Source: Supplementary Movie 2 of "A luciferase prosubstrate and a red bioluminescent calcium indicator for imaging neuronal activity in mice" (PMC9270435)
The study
The authors make a luciferase substrate for use in the living mouse brain and a red-emitting bioluminescent calcium indicator, BRIC, and test them in cell lines, cultured neurons, brain slices and awake mice.

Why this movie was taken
It is part of the tests of BRIC in cultured cells. Primary neurons from embryonic day 18 mouse brain were transduced with an AAV carrying BRIC under the neuronal hSyn promoter and filmed 4 or 5 days later. The light comes from BRIC acting on its substrate DTZ (100 µM), with no excitation light; BRIC emits more when calcium rises. During filming, high-potassium buffer (about 30 mM K+ final) is added to depolarise the cells; the moment is not marked in the frames at hand. Single panel, pseudocolour from black/blue (low) to yellow/white (high), colour bar 25 to 300. 40× objective, 2 s exposures without intervals; no clock or scale bar visible. The methods describe correcting such stacks for the signal decay as substrate is used up.

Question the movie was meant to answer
Does the BRIC signal in cultured neurons change when high potassium is added, and if so, in which cells and when?

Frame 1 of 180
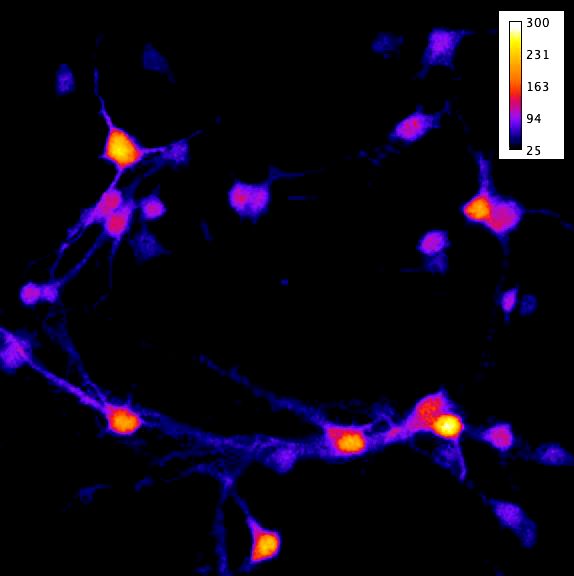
These are embryonic mouse neurons in culture, which have settled as single cells and small clusters and joined their neurites into a loose network. The hSyn promoter restricts BRIC to neurons, so any glia or untransduced neurons are dark here. BRIC is a luciferase-based sensor that oxidises DTZ and emits more light when it binds calcium. Resting neurons are known to hold cytosolic calcium near 100 nM by pumping it out or into stores, against a more than thousandfold gradient. Raising external potassium to about 30 mM should shift the potassium equilibrium potential to roughly −40 mV, depolarising every cell at once and opening voltage-gated calcium channels. The test is whether BRIC reports that influx, and in which neurons.

The network is probably still at baseline, though one frame cannot prove it. About two dozen somata already glow, because BRIC emits some light at resting calcium. A handful of cell bodies are several times brighter than their neighbours, including cells touching each other. This spread probably reflects viral dose and expression more than calcium, although spontaneous activity could contribute. Neurites, including the thick bundle linking the lower somata, are dimmer, as expected from their small volume of cytosol. Each cell must therefore be judged against its own starting level.

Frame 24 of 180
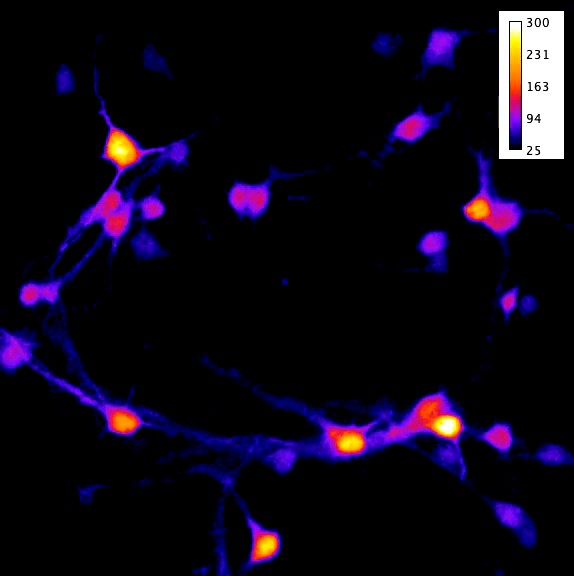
The network is still at rest: over about 46 s (23 exposures of 2 s), no neuron shows an abrupt rise in BRIC signal and no wave passes through the neurites. Resting calcium therefore seems to be held nearly steady by the balance of leak and extrusion, and high potassium has probably not yet reached the cells, since it should depolarise them nearly together.

The bright somata stay bright and the dim ones dim, even where they touch. This strengthens the view that the spread comes mainly from BRIC expression, because bursts of firing would make cells rise and fall. Small or single-spike transients could still be lost in 2 s of averaged light.

The slow drift differs between cells. The right-hand cell of the touching pair in the upper middle climbs by about a fifth while its partner gains about 5%; the small cell beside the right-hand vertical process also climbs by almost a fifth. Many others gain 5 to 10%, the dim isolated upper-left cells slip slightly, and thin neurites gain nothing clear. Substrate equilibration or decay correction could explain a shared drift, but hardly a climb in one of two touching cells of similar brightness, so those cells may be slowly loading calcium.

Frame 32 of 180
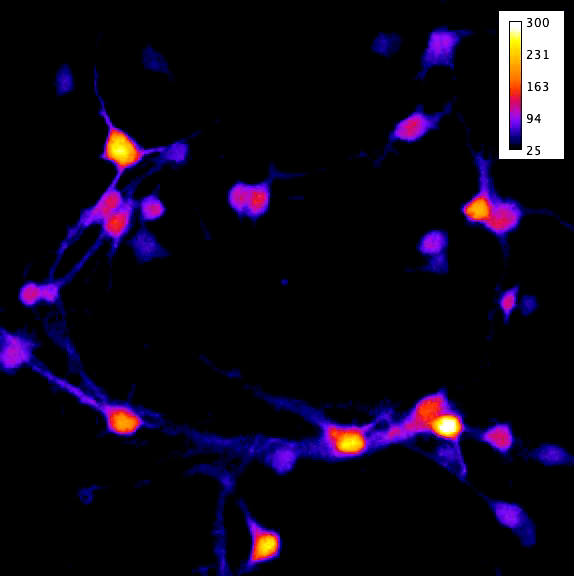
Most neurons stay at rest for another 16 s or so: no soma makes an abrupt step in BRIC signal, and no change spreads along the neurites or between touching cells. Calcium entry and extrusion therefore still appear balanced in most cells, with no sign that high potassium has reached them.

The right-hand cell of the touching pair in the upper middle keeps climbing, by roughly another tenth, while its partner stays level. The rise is too slow and steady for a spike-driven transient; it may be a slow calcium load in this one cell, perhaps from a leaky or less healthy membrane. The faintest neurites come and go from one exposure to the next without any order along their length, as expected when a thin process holds so little sensor that its light sits near the detection floor.

The slow brightening does not clearly continue in the bright somata, which argues against a progressive calcium load there. This nearly steady period gives each neuron its own baseline for judging a later response.

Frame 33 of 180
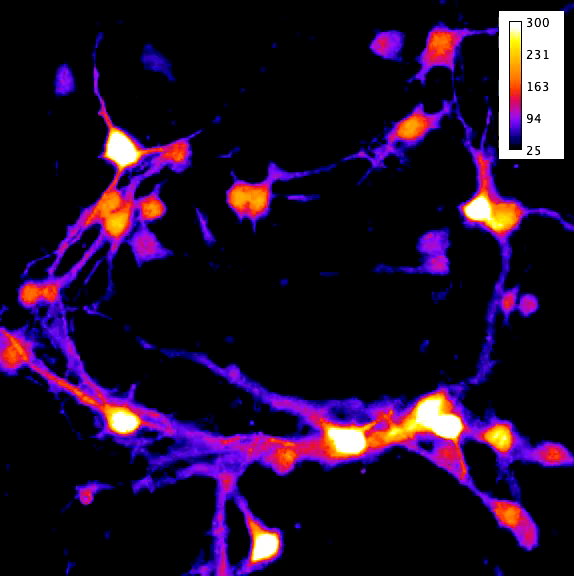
Calcium is now flooding into most of the neurons, almost certainly because the high-potassium buffer has reached them. Within one 2 s step, BRIC signal jumps in somata across the whole network, with no visible order from cell to cell, which fits a shared depolarisation better than a synaptically relayed wave. In other cultured neurons 30 mM potassium brought the membrane to about −26 mV [PMC7711227], where voltage-gated calcium channels open; they are the likely main entry route, though evoked firing and glutamate release may add to it.

Neurites rise as strongly: the lower bundle roughly doubles or more, and processes that were below detection appear along their length. Their high surface-to-volume ratio should let channel influx load them quickly. The brightest somata exceed the display range, hiding their true increase.

The response is uneven. Even the two dim, isolated upper-left cells rise by about half. The small cell beside the right-hand vertical process gains only about a fifth, while its dim neighbour doubles. The rounder cell of the right-hand pair stays essentially unchanged at its centre, although the cell touching it doubles. That non-responder argues against a general rise in substrate or background light; it may be immature or unhealthy, or its sensor may already be near saturation.

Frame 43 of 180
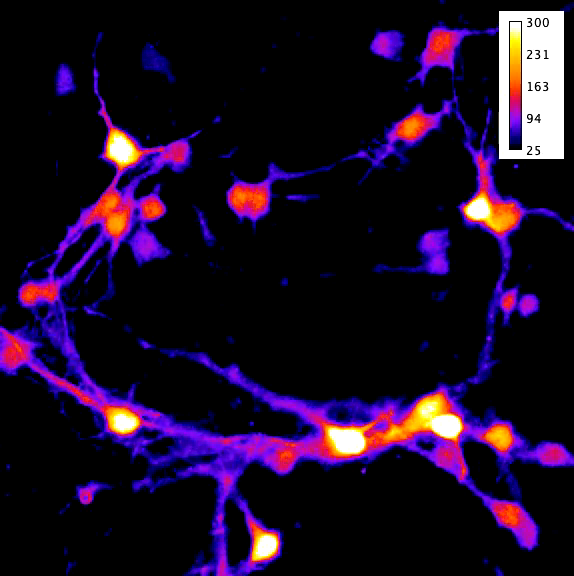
The neurons are coming down from their calcium peak while staying well above rest. Over about 20 s, BRIC signal slips by roughly 10 to 18% in most readable somata and also falls in neurites, with no second jump and no wave. The brightest upper-left neuron falls partly back within the display range, and the small cell beside it dims clearly. Yet processes that were undetectable at rest still glow along their length, so calcium has not returned to baseline.

Sustained depolarisation probably keeps some voltage-gated channels open, particularly L-type, while others inactivate and pumps, exchangers, stores and mitochondria remove calcium. Entry would then be shrinking below clearance.

The pace differs between cells. The right-hand cell of the touching pair in the upper middle falls fastest, whereas the small cell beside the right-hand vertical process has not begun to fall and creeps slightly higher, suggesting different channel or clearance capacity. The somata still above the display limit cannot be judged. The dim upper-left cells fade in step with the stronger responders, as calcium removal would predict, although substrate loss or imperfect decay correction could add to it.

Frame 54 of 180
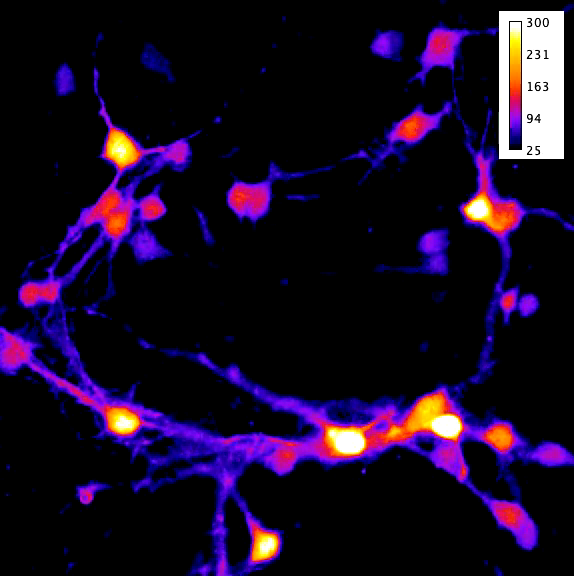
The neurons are still clearing calcium: over about 22 s, BRIC signal sinks smoothly in nearly all responding somata and in the neurites, by roughly 10 to 20% where it can be read, with no new jump or wave and no levelling off. The neurons are probably still depolarised, with calcium entry shrinking as voltage-gated channels inactivate while pumps, exchangers and mitochondria keep removing calcium.

The brightest upper-left neuron and the lowest neuron now fall largely within the display range, revealing a decline that saturation had hidden. The small cell beside the right-hand vertical process stays close to its peak, dropping only a few per cent, so it either holds calcium longer or still admits it. Thin processes that were undetectable at rest remain visible, so calcium probably stays above baseline there.

The dim upper-left cells fall by about a tenth, close to the common rate, so a shared loss such as substrate consumption could account for part of the decline. The movie cannot separate that from calcium removal.

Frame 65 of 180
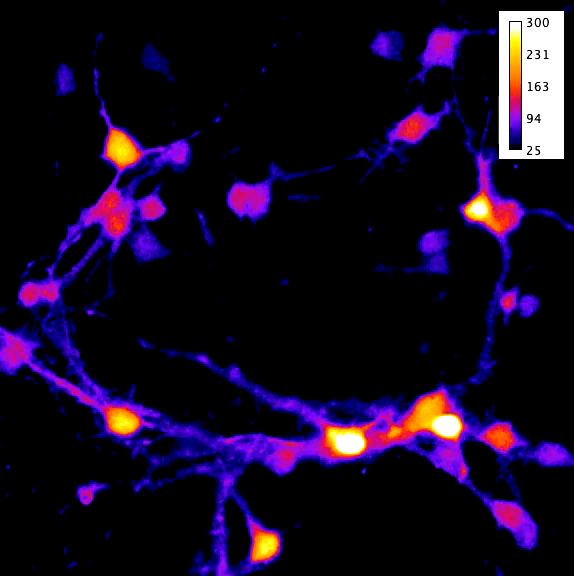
The neurons keep losing BRIC signal together, about a minute after the calcium jump, with no rebound, oscillation or wave over these 22 s. Calcium entry therefore probably remains smaller than clearance, as expected if voltage-gated channels go on inactivating under steady depolarisation. The brightest upper-left neuron, the elongated upper-right one and the touching pair between them dim by about 9 to 16%, and in the first of these the light is almost back at its resting level. This similarity suggests a process common to the cells, whether calcium removal or substrate loss.

The cells have also begun to change shape. Several somata, including the lowest neuron and the one just right of the two brightest lower somata, are now roughly 10 to 15% wider in radius than at rest. Their edges stay sharp, so blur is an unlikely cause; the neurons are probably taking up chloride and water. In brain slices, 26 mM potassium can trigger spreading depolarisation with reversible swelling of dendrites [PMC8536653].

Along the long process above the lower bundle, thin stretches fade while one spot holds its light, the first hint of a bead. The two brightest lower somata remain partly above the display range, hiding their time course.

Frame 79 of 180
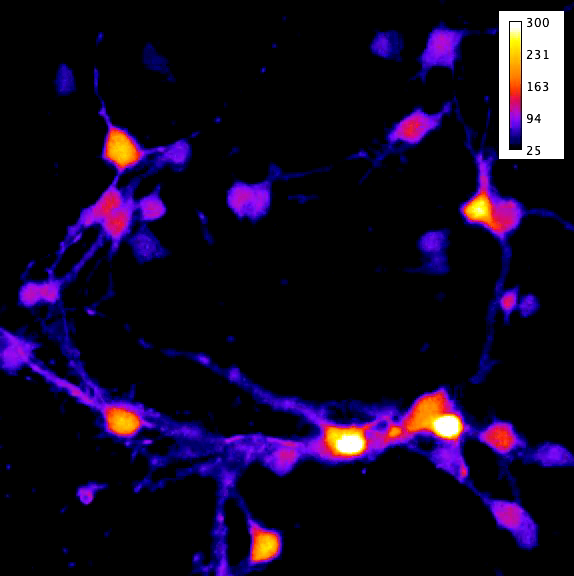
The neurons are still losing BRIC signal about 90 s after the jump, smoothly over these 28 s and without any renewed rise or spreading event. Calcium clearance probably still exceeds entry through the channels that remain open. The network shows no sign of breaking into synchronised bursts, as expected if steady depolarisation keeps sodium channels inactivated, though 2 s exposures would blur brief firing.

The fall reaches both soma and neurite of the same cell: the neuron at the left edge and its thick process dim together, so neither compartment visibly holds calcium longer. The brighter cell of the upper touching pair on the right now comes almost entirely within the display range, while the two brightest lower somata still exceed it. The dim upper-left cells fall by 7 to 8%, near the slower end of the range, and a few other cells are already below their resting light.

Small spots on several processes do the opposite: they brighten in place, most clearly beside the process that runs down from the lower bundle, while the bundle itself dims. Local swellings that gather sensor or hold calcium would do this; simple fading would not.

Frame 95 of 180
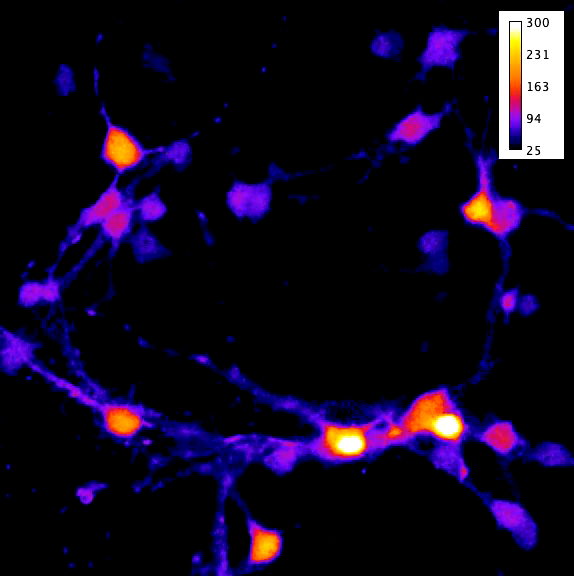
The neurons are still drifting down from their calcium peak about two minutes after the jump, slowly and with no rebound, burst or wave over these 32 s. Extrusion and uptake into stores or mitochondria may still outpace entry through the voltage-gated channels that have not inactivated, but about half of the somata are now dimmer than at rest. Depolarised cells are unlikely to hold less calcium than before, so swelling or loss of substrate must also be lowering the light.

The fall is uneven. The touching pair below the brightest upper-left neuron, the elongated upper-right neuron and the small cell beside the right-hand vertical process lose roughly 11 to 13%, whereas the brightest upper-left neuron loses about 4%. Substrate loss alone should dim cells by a similar fraction, so calcium handling or swelling probably differs between them.

The long process above the lower bundle now breaks into separate spots: its thin middle stretch loses about half its detectable light, while the spots hold or gain. Somata go on widening, the lowest one to about a quarter beyond its resting radius. Together this looks like beading and swelling. The two brightest lower somata remain partly above the display range, so their calcium still cannot be followed.

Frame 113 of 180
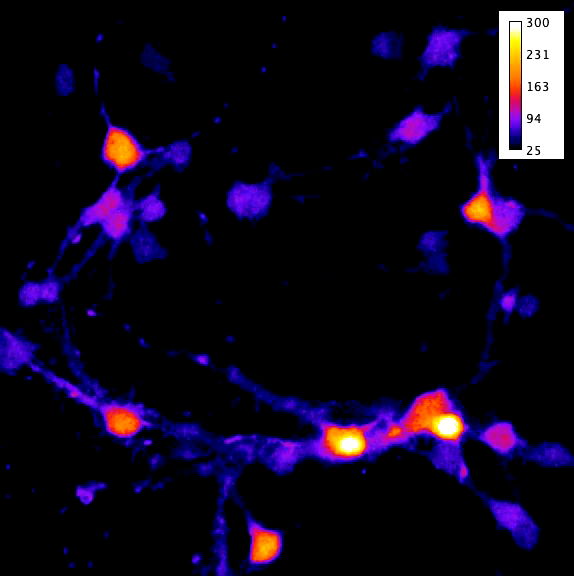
The neurons are still losing BRIC signal more than two and a half minutes after the jump, slowly and without a burst, wave or second rise over these 36 s. Calcium removal may continue, but it can no longer explain most of the fall: about two thirds of the somata are now below their own resting light although the cells are presumably still depolarised. The rounder cell of the right-hand pair, which did not answer the potassium, goes on dimming, by about a tenth. It had no extra calcium to clear, so it is probably losing substrate or sensor.

The two brightest lower somata are joining the decline: the area above the display limit shrinks, clearly in the left one and only slightly in the right one.

Beading advances. Along the long process above the lower bundle, thin stretches sink toward the detection floor while a spot in the same place brightens, and other spots on neighbouring processes brighten too. These beads stay put, so they are not travelling calcium events. In young cortical slices, beads formed after NMDA receptor overactivation keep high calcium [PMC12502544]; here brightness could mean calcium, trapped sensor, or both.

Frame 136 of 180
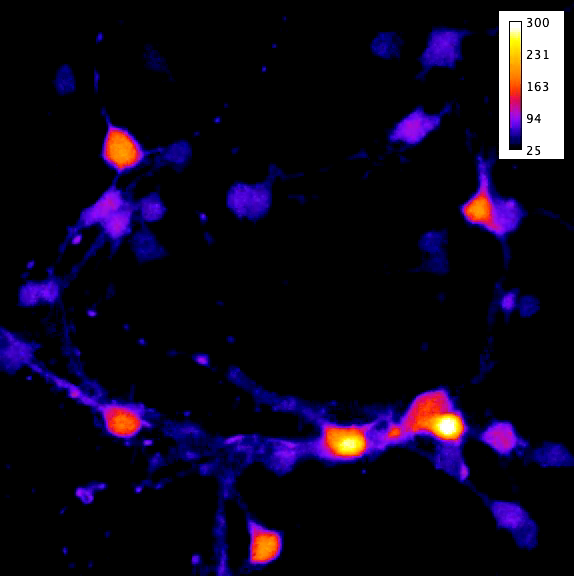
The neurons are still drifting down nearly three and a half minutes after the jump. Over these 46 s most somata lose 5 to 15% of their BRIC signal, and the great majority now lie below their resting light, so the slow fall does not show that calcium entry and removal are in balance. Swelling, which spreads a soma's light over a larger area, and loss of substrate or sensor are likely contributors. The brightest upper-left neuron dims by about 4%, while the elongated upper-right one and the touching pair below the former lose about 9 to 10%. No soma rebounds and no wave crosses the network, so there is no sign that the neurons have repolarised and resumed large bursts.

The left of the two brightest lower somata now lies almost wholly within the display range, confirming its decline; the core of the right one still exceeds it. The dimmer of the two upper-left cells sinks almost to the detection floor, and its neighbour falls by about 4%.

The fine process below the right-hand pair becomes patchy, where lost light and fragmentation cannot be told apart. Elsewhere beads keep their places and several brighten while the stretches between them fade, which lost light alone would not produce.

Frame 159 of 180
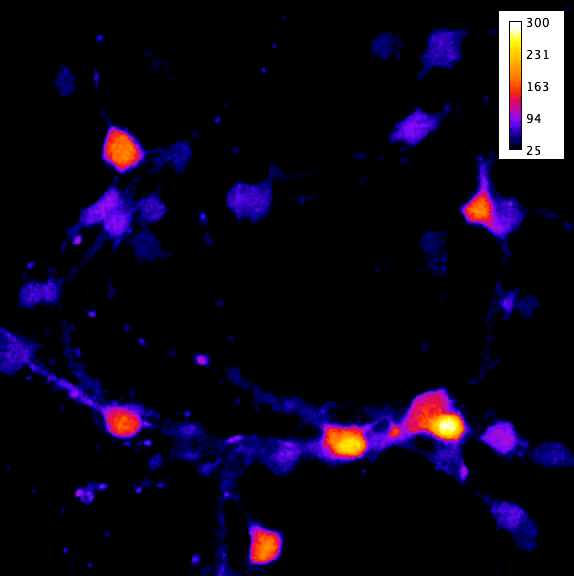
The neurons are still fading a little more than four minutes after the jump. Over these 46 s no soma rises again and no wave crosses the network, while nearly every soma has fallen below its resting light. Residual calcium clearance, dilution by swelling and loss of substrate or sensor would all look alike here, so calcium balance cannot be read from it.

The small cell beside the right-hand vertical process and the unresponsive rounder cell of the right-hand pair lose most, about 16% each; the cell just right of the two brightest lower somata loses about 9%, and the brightest upper-left neuron about 6%. Both dim upper-left cells fall by about 8%, one of them breaking up at the detection floor. The right of the two brightest lower somata now has only a small core near the display limit, so its decline is becoming readable.

The somata remain enlarged, the lowest now about 30% wider in radius than at rest. The bead on the long lower process brightens further, now the brightest point along that neurite, as does one just below the upper-left cluster. Swollen somata and beaded neurites suggest early, possibly reversible stress from sustained depolarisation.

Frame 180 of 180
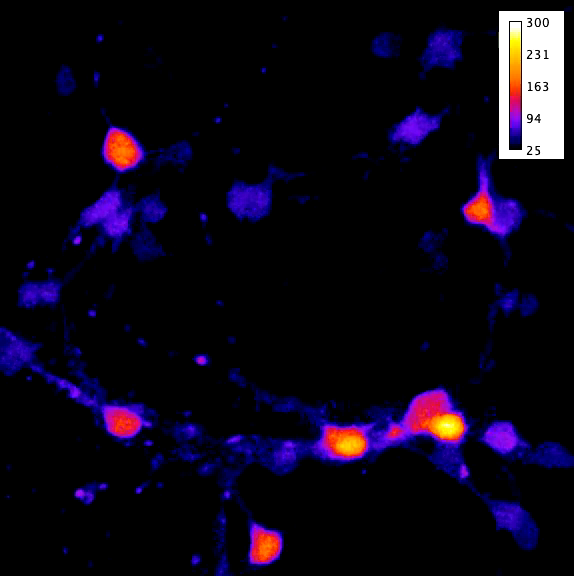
The neurons end the movie still fading slowly, nearly five minutes after the calcium jump. Over these last 42 s most somata lose about 4 to 10% of their BRIC signal and none clearly rebounds; the small cell beside the right-hand vertical process loses most, about 17%. Almost every soma ends below its resting light, typically at about 70% of it. Some calcium entry through channels that resist inactivation may persist, but the light cannot show a calcium balance, because swelling and loss of substrate or sensor also lower it. In the lowest neuron, whose radius has grown by about a third, light at the centre is down by nearly 30% above the display floor while the light summed over the soma is near its resting value.

For the question asked, most neurons answered within one 2 s exposure, in soma and neurite together, and then declined over minutes; one cell did not answer and one answered weakly. This fits shared depolarisation opening voltage-gated channels. The movie has no washout, channel blocker or buffer-only addition, so it cannot prove the entry route or show whether the neurons can recover. Several somata end swollen and several neurites end as rows of fixed beads, a sign of stress that may or may not be reversible.

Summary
Resting neurons keep cytosolic calcium low by extrusion and uptake. High external potassium should depolarise them and open voltage-gated calcium channels, so BRIC emits more light. For about 64 s most neurons stayed near their individual baselines, a spread that probably mostly reflects expression, though two cells climbed slowly by a fifth or more. At frame 33, BRIC signal jumped within one 2 s step in most somata and neurites, with no resolvable wave. In most readable somata about two thirds or more of the gain was gone by frame 65, about 1 min later, probably through channel inactivation and calcium removal. By frame 113, about 2.7 min after the jump, about two thirds of the somata were below their resting level, and by frame 180, nearly 5 min after it, almost all were, typically at about 70%.

Calcium is unlikely to have fallen below rest during depolarisation, so the late fade probably includes substrate or sensor loss and dilution by swelling, and no calcium balance can be claimed. From about a minute after the jump several somata swelled, and neurites broke into fixed beads.

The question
Yes. BRIC signal changes abruptly, most plausibly because of the potassium addition. Frame 32 is still at baseline; frame 33 (about 64 s) shows the rise in nearly all visible neurons and their neurites. Even the two dim, isolated upper-left cells rise by about half. The exceptions are the rounder cell of the right-hand pair, which does not brighten while its partner doubles, and the small cell beside the right-hand vertical process, which gains only about a fifth and then stays near its peak for about 40 s. Frames 65, 113 and 180 show the decline.

The movie answers clearly which cells change and when. It answers only partly whether potassium caused it: the addition is unmarked, and there is no buffer-only control, channel blocker or washout. Saturation hides the peak in the brightest somata.

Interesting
First, the neurons swell and bead. Several somata end about 15 to 35% wider in radius, with edges that stay sharp. Neurites that were continuous at frame 33 become spotted, with the long lower process breaking up mainly between frames 79 and 95, and more than a dozen fixed spots brighten while their surroundings fade. Chloride and water entry under depolarisation is the likely cause: 26 mM potassium can evoke spreading depolarisation with reversible dendrite swelling in slices [PMC8536653], and beads after NMDA receptor overactivation hold high calcium [PMC12502544]. Confidence is fairly high for the shape change, low for its cause. A calcium-insensitive membrane marker, with low chloride, calcium removed or glutamate receptors blocked, and a washout, would test it.

Second, cells end at very different fractions of their resting light. The two brightest lower somata and a few dim cells end within about 10% of it, while others fall to half or less. They may clear calcium differently, swell differently, or differ in expression or substrate supply. Confidence is low as to why. A co-expressed calcium-insensitive luciferase of another emission, plus fresh DTZ at the end, would separate these.

Third, the rounder right-hand cell does not respond at frame 33 despite its touching partner's doubling, and then loses more of its light than any other tracked cell, about 60%. It may lack channels, have a sensor already saturated with calcium, or be dying and leaking sensor. Confidence is low. Ionomycin, a viability dye and patch recording would distinguish these.

